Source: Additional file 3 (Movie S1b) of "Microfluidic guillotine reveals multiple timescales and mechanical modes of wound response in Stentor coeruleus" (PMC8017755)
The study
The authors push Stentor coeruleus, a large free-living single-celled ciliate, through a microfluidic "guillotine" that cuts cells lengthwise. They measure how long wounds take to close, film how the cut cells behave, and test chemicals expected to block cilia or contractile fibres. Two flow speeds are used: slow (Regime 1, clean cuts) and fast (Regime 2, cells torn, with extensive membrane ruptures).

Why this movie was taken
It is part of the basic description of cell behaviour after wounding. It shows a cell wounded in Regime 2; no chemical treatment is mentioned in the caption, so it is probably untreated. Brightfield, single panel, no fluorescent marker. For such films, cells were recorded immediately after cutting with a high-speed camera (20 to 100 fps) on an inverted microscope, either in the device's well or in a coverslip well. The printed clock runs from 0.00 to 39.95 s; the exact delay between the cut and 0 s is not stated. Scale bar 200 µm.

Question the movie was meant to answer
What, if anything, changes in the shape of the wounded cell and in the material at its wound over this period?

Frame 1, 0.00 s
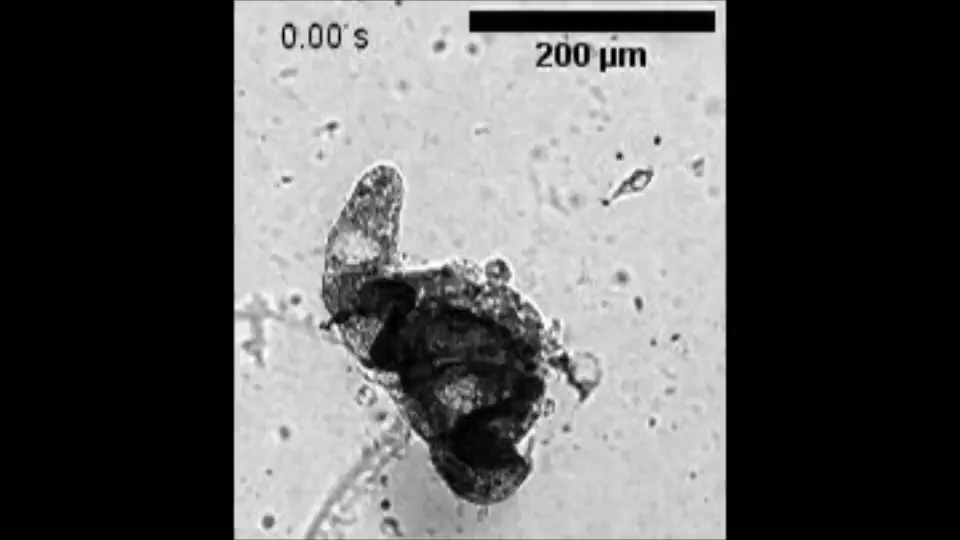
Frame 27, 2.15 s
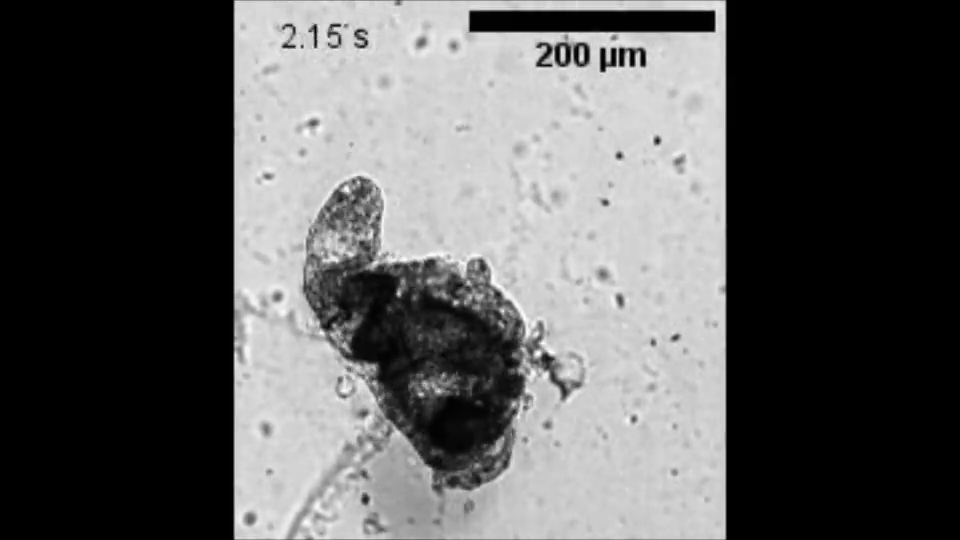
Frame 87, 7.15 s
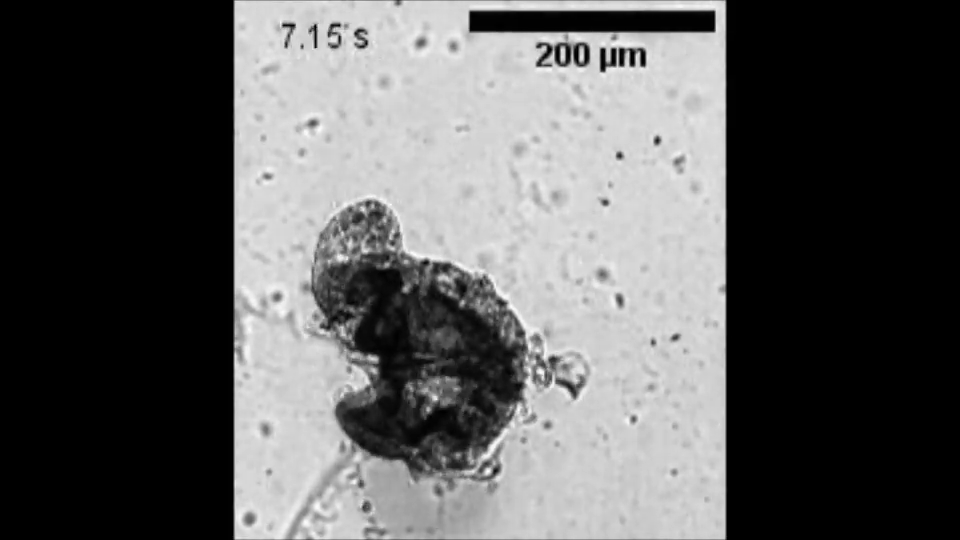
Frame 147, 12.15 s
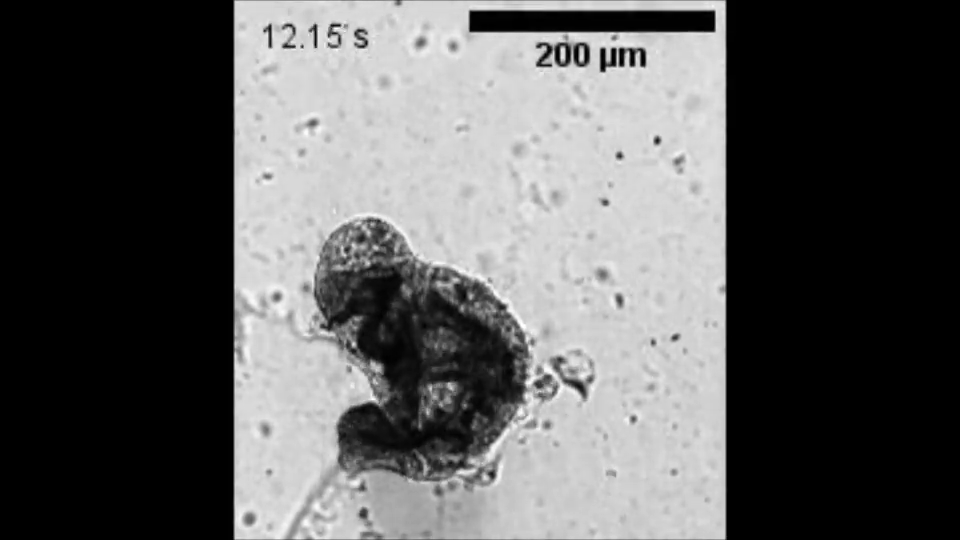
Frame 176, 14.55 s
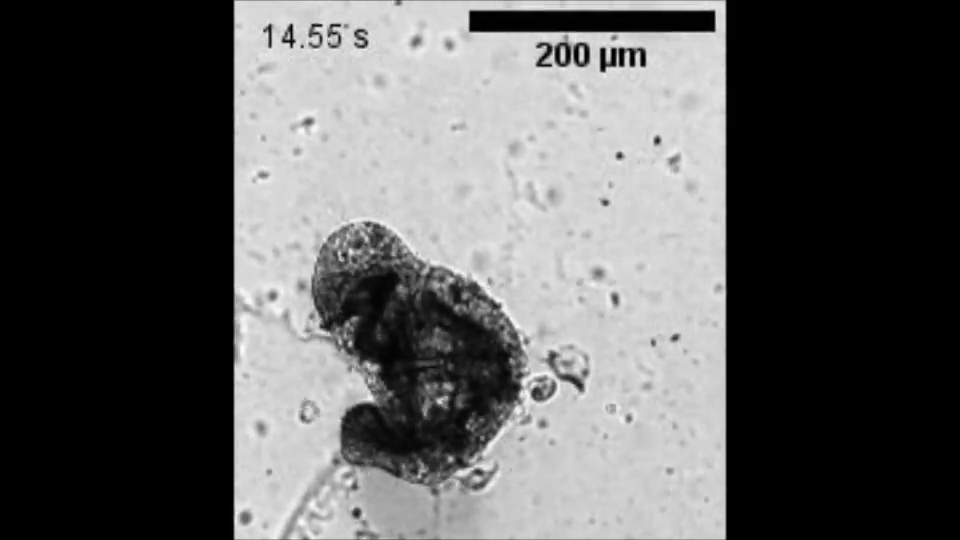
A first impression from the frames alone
Exposed cytoplasm returns on one smooth, slowing course. Seen: the tip of the pale lobe comes in by about 77 µm over 40 s at a steadily falling speed, first rounding, then losing projected area, and merges into the outline by about 25 s. The notes give a time constant near 16 s. Neither the swings of the other end nor the field jolts near 14.65 s and 31.15 s produce a visible step. Inference: this resembles relaxation of cortical or surface tension against a viscous interior and not repeated myoneme pulls. Cytoplasm retrieval is likely an intended subject of the film; the single slow course and its independence are the less expected parts. How much volume returns is uncertain because the lobe also darkens and may thicken.

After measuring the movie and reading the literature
Spilled cytoplasm draws in smoothly, perhaps incompletely
In one torn Stentor, a finger of spilled cytoplasm shortens quickly and then ever more slowly, levelling off within about 20–25 seconds; much of its later apparent return is the whole cell moving, and how much material truly goes back in cannot be told from this flat view.

Three tests the claim most needs cannot be run: depth, further retrieval films, and retrieval with myonemes blocked. This is one lobe on one cell.

When Stentor is torn, cytoplasm bulges through the wound. The paper calls its return 'cytoplasm retrieval', and this cell is its example in Fig. 3b. The first reader saw the lobe come in on one smooth, slowing course and inferred tension against a viscous interior.

The slowing is real, but the reference matters. Dark specks belong to the camera; sample features show that the stage moved several times. With this removed, the tip travels 71 µm. The cell itself also moves: measured from the dark hook at the lobe's base, or from a mid-body fibre, the tip comes in by 56 µm. After 12.5 s, 16.6 of 27 µm is the hook moving. The time constant is 13.8 s in the field but 7.3 s from the hook and 9.1 s from mid-body. So the noted 16 s mixes two motions. One exponential is only approximate; two fit better.

Independence is weaker than claimed. At 2 of 2 jolts no step exceeds ordinary variation, but injected steps show that only those of about 2 µm would be caught reliably. A swing-linked term is absent overall from the hook (-0.1 µm), yet is 1.7 µm in the first half, and 2.4 µm from mid-body. Fewer than two swings cannot settle this.

Did material return? The lobe shortens while widening, and a pale cap remains at 40 s. Treated as round, it loses between 19% and 72% of its volume, and absorbance falls by 7% to 80%, depending on where its base is drawn. Return of some volume is likely; its amount is unmeasured.

None of the three other films opened shows a completed retrieval. In the twisting film a spilled lobe also recoils and slows yet stays outside, a hint that recoil alone does not prove retrieval; that track is rough and not monotonic.

Overdamped recoil under surface or cortical tension fits best. Active cortex contraction, the authors' bleb analogy, would look the same. Their iodide data, no significant change in duration, argue against myoneme pulls, though retrieval became rarer.

Fig. 4d gives total durations and Fig. 5c a cartoon; supplement images could not be displayed. The trajectory and cell-frame correction were not found there. The nearest known process opened is bleb retraction. This is a modest refinement of a published example.

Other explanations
Percentages overlap, since processes may act together.
1. Active contraction of a newly formed cortex, as in bleb retraction (authors' suggestion). Same curve expected; cannot be separated from passive tension here. About 40%.
2. Mostly rounding, flattening or gelation with little return. FOR: S1c lobe recoils and darkens without retrieval (1 of 1); cap persists and widens here; volume and absorbance losses can be as low as 19% and 7%. AGAINST: with higher base lines they are over 70%. About 30%. The S1c comparison is weak: its tip sits still for the first 0.3 s and moves outward again by about 6 µm after 5.3 s, its fitted amplitude (43) exceeds the observed travel (about 30 px), the segmentation is rough and the cell is pulling away.
3. Stage drift, cell translation or tilt. Accounts for about 15 of 71 µm and about 60% of travel after 12.5 s, not the first 12 s. Tilt untested; about 10% as main cause.
4. Myoneme pulls. No step of 2 µm or more at the jolts; smaller pulls or slow swing coupling are not excluded. About 8%.
5. Cytoplasmic streaming (also named by authors). The body is too dark to test; about 10%.

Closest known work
PMC8017755 (source, opened): nearest; same cell, phenomenon and bleb idea. Left as new: the frame-by-frame trajectory, the separation of cell motion from lobe shortening, and the 7-9 s cell-frame time constant, in one lobe. PMC4632591 (opened, passages): model of bleb retraction as an overdamped process over 1-2 min, needing cortex contraction plus membrane shrinkage; same kind of process, but not spilled cytoplasm of a cut ciliate. PMC8511388 (opened, passages): Stentor regeneration review; no retrieval kinetics in the passages returned. PMC13525611 and PMC11018760 (search openings only, not opened): Stentor wound survival and microsurgery. The paper's ref. 29, cited for spilled Stentor cytoplasm flowing back, was not opened.

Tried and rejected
Drift from the upper-right field locked to camera-fixed specks and jumped between two solutions; replaced by a blurred sample-fixed feature. Lower-left trail template followed the swinging tail. High-pass residuals gave r = -0.46 between tip-hook and swing, above its 95% null of 0.42; filtering an exponential leaves curved ends, and the joint fit gives -0.1 µm, though +1.7 µm in the first half alone. My first claim that no step above 0.3 µm exists was too strong: the injection test puts the limit near 2 µm. My first estimate of 20-40% returned, and that only a minority re-enters, was dropped because it depends on the base line. Intensity-split segmentation of the S1c lobe lost dark parts; replaced by edge positions. Kymograph jump at about 34.4 s: tip step -0.23 ± 0.17 µm in the field. Not runnable: 3D volume, more retrieval films, myoneme-blocked retrieval films (none supplied).

